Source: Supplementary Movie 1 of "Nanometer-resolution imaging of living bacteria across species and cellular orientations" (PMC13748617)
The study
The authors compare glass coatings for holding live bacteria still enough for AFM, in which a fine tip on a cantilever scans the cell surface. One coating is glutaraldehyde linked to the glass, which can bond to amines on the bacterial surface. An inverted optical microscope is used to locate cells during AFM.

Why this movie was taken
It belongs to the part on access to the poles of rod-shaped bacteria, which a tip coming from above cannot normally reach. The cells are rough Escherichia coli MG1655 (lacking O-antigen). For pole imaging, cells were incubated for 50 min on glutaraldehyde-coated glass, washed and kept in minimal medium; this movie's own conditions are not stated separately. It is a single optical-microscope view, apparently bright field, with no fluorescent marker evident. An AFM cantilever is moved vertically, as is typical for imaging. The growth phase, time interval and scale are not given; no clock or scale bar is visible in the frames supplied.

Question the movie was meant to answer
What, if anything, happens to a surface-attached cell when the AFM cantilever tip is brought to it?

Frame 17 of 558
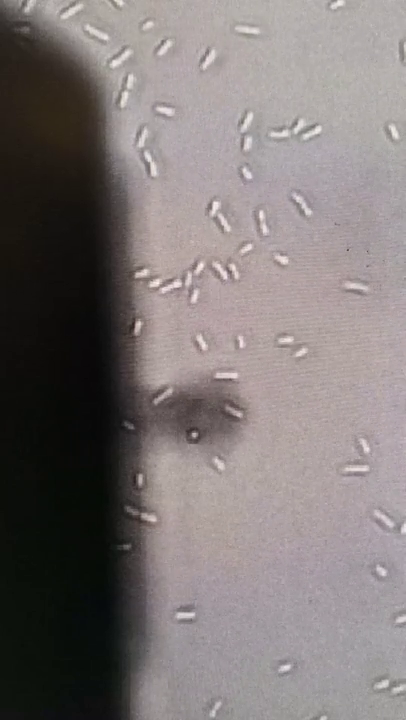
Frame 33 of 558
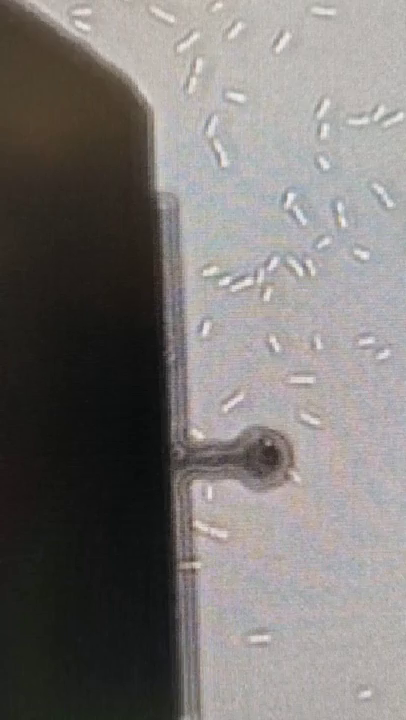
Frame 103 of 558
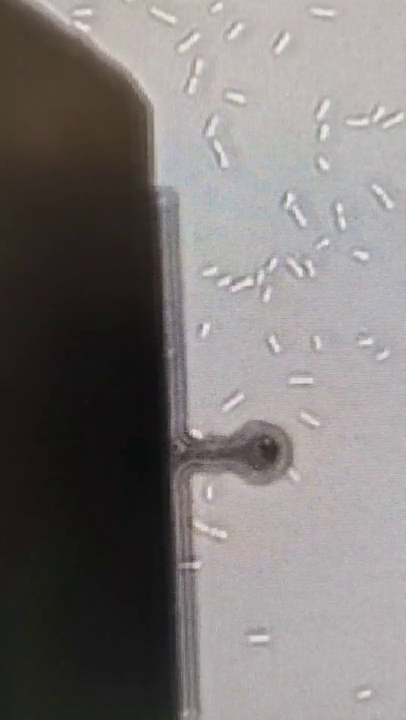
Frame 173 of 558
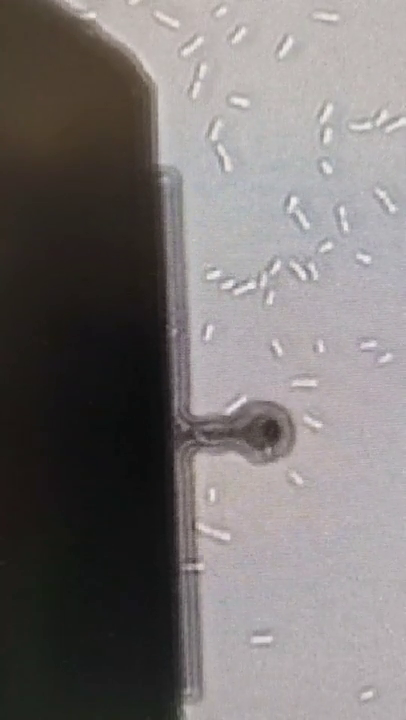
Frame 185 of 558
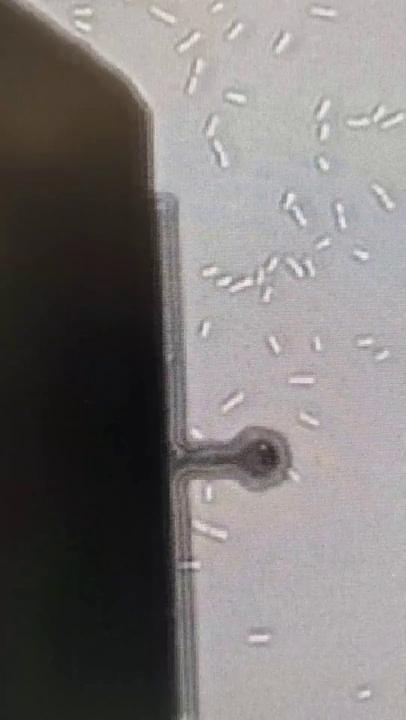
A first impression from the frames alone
Pole-attached cell tolerates several sweeps, then shifts in one step and holds the new position. Seen: the round point keeps its place relative to flat neighbours through the first sweeps (for example frames 33, 64, 96, 112). From frames 124-128 onward it sits about a quarter of a flat rod's length farther along the sweep direction (compare 112 with 143, 173 and 207 at similar tip positions). It stays compact and holds that place for many further sweeps. Established: glutaraldehyde can bond several surface amines, and a standing rod puts a lever arm on a small footprint. Inference: a subset of polar bonds failed, or the cap re-bonded after a small slide, giving a second stable pose. A gradual elastic lean would not be expected to produce one step followed by a plateau. Sliding and leaning cannot be separated from above.

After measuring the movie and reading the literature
Upright bacterium gets knocked over in steps
One Escherichia coli cell standing on its end survived five recorded passes of a microscope tip, was displaced and probably tilted on the sixth, held that place for about fifteen more passes, and was then pushed further so that part of its rod shape showed.

A rod-shaped bacterium glued to glass by one pole looks like a bright point from below. In this movie an AFM lever sweeps over one such cell, and the first reader noticed that the point jumps once and then stays. What cannot be tested comes first: there is one cell, one movie and no force or height record, so the cause at the level of bonds stays open.

The jump is real. With every frame locked to 34 flat cells, the point sits at y 443.2 before and y 448.6 after, with a smaller move in x: about 6 px, or 0.23 of a flat rod. All 12 dwells before lie below all 31 dwells after. The shift is the same whether the point is seen above or below the tip. Flat cells used as controls move 0.7 px or less where uncovered, and up to 1.2 px where the lever partly covers them. Synthetic spots under the lever are recovered within 0.4 px. A step fits far better than a drift.

The tip's estimated crossings show five tolerated, displacement in the sweep direction on the sixth, then 15 held. Earlier sweeps may be missing because of a blank insert. The move is hidden under the tip, so "one step" means within one half-sweep.

The claim that the spot simply stays compact needs correction. Its long axis grows from 5.9 to about 7.5 px. Lever shading alone does not cause this: a round test spot reads 5.3-5.6 px at both places. This favours a partial tilt, but the growth is small at some lever positions, the dark ring weakens clearly only at the lower turn, and a slide is not excluded. Nor is the new place final. Near 363 the point becomes an oblique streak of about 11 px and shifts in x, and near 457-467 it shifts back. The event at 124 is best read as the first stage of a staged toppling. The reader's argument rules against a gradual lean, not against a sudden lasting one.

Failure of some polar bonds is plausible, because the paper calls the bond reversible, but it is untested. The authors made this movie to show that the lever dislodges the cell and reveals the rod. They do not describe the stages in what I read; Fig. 5 could not be opened, and the Supplementary Information shows none. Multi-tether adhesion work (PMC5491521) makes partial detachment unsurprising. What remains is useful detail on a reported event in one cell.

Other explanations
(1) Refraction or masking by the lever, about 0.03. For: the spot is only seen through the lever, and partly covered flat cells shift by up to 1.2 px. Against: same 5-6 px shift at both turns, injection bias 0.4 px or less, still flat cells.
(2) Stage, camera or perspective drift, below 0.02. Against: affine registration to 34 cells; controls move 0.7 px or less where uncovered.
(3) Foot slides while the cell stays upright, about 0.25. For: the spot is still fairly compact until 362, and lengthening is weak at some lever positions. Against: mean lengthening from the step onward, not produced by shading.
(4) Gradual elastic lean, about 0.03. Against: step beats line; flat plateau; no recoil at either turn. This does not exclude an abrupt, lasting lean.
(5) Debris, or a round cell on the tip, about 0.03. Against: fixed to the glass while the lever travels 40 px, rod-like later.
(6) Bond-by-bond failure versus envelope deformation at the pole: not separable without force data.

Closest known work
Nearest: PMC13748617 (source, opened): same cell and event, reported as dislodging that reveals the rod. Left as new: the staged time course only (five recorded crossings tolerated, one step, about 15 crossings held, then further change), in one cell.
PMC5491521 (opened in part): cocci on glass held by many tethers that detach and re-attach in turn; same general idea of partial bond loss without release; differs in Brownian motion and force curves, no standing rod.
PMC4256016 (opened in part): E. coli held by several yielding fimbrial bonds resists stepwise shear; differs in force and bonds.
PMC7138128 (opened in part): coatings for AFM of live E. coli; poorly held cells detach; no upright cells in the passages read.
PMC6137044 (opened in part): APTES-glutaraldehyde holds E. coli with no visible movement for hours; no tip force.
PMC5125162 (abstract only): AFM tips push chondrocytes sideways to detach them.
Searches for upright rods toppled by a tip returned only the source paper as relevant.

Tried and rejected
Whole-block registration was not enough, because zoom differs between upper and lower blocks; replaced by affine fits. The first script failed on a library argument. Frames 1-17 (other zoom and focus) were not used for position; 18-31 are blank. Flat cells under the lever edge are only partly reliable controls. Hidden-spot dwells give spurious positions and were removed by amplitude and position limits; the effect of the filter was then checked. The dark-ring change was tested at matched lever positions and is strong only at the lower turn, so it is downgraded. Shape after about 505 is dim and was not relied on. No scale or clock, so no micrometres, seconds or forces are claimed.

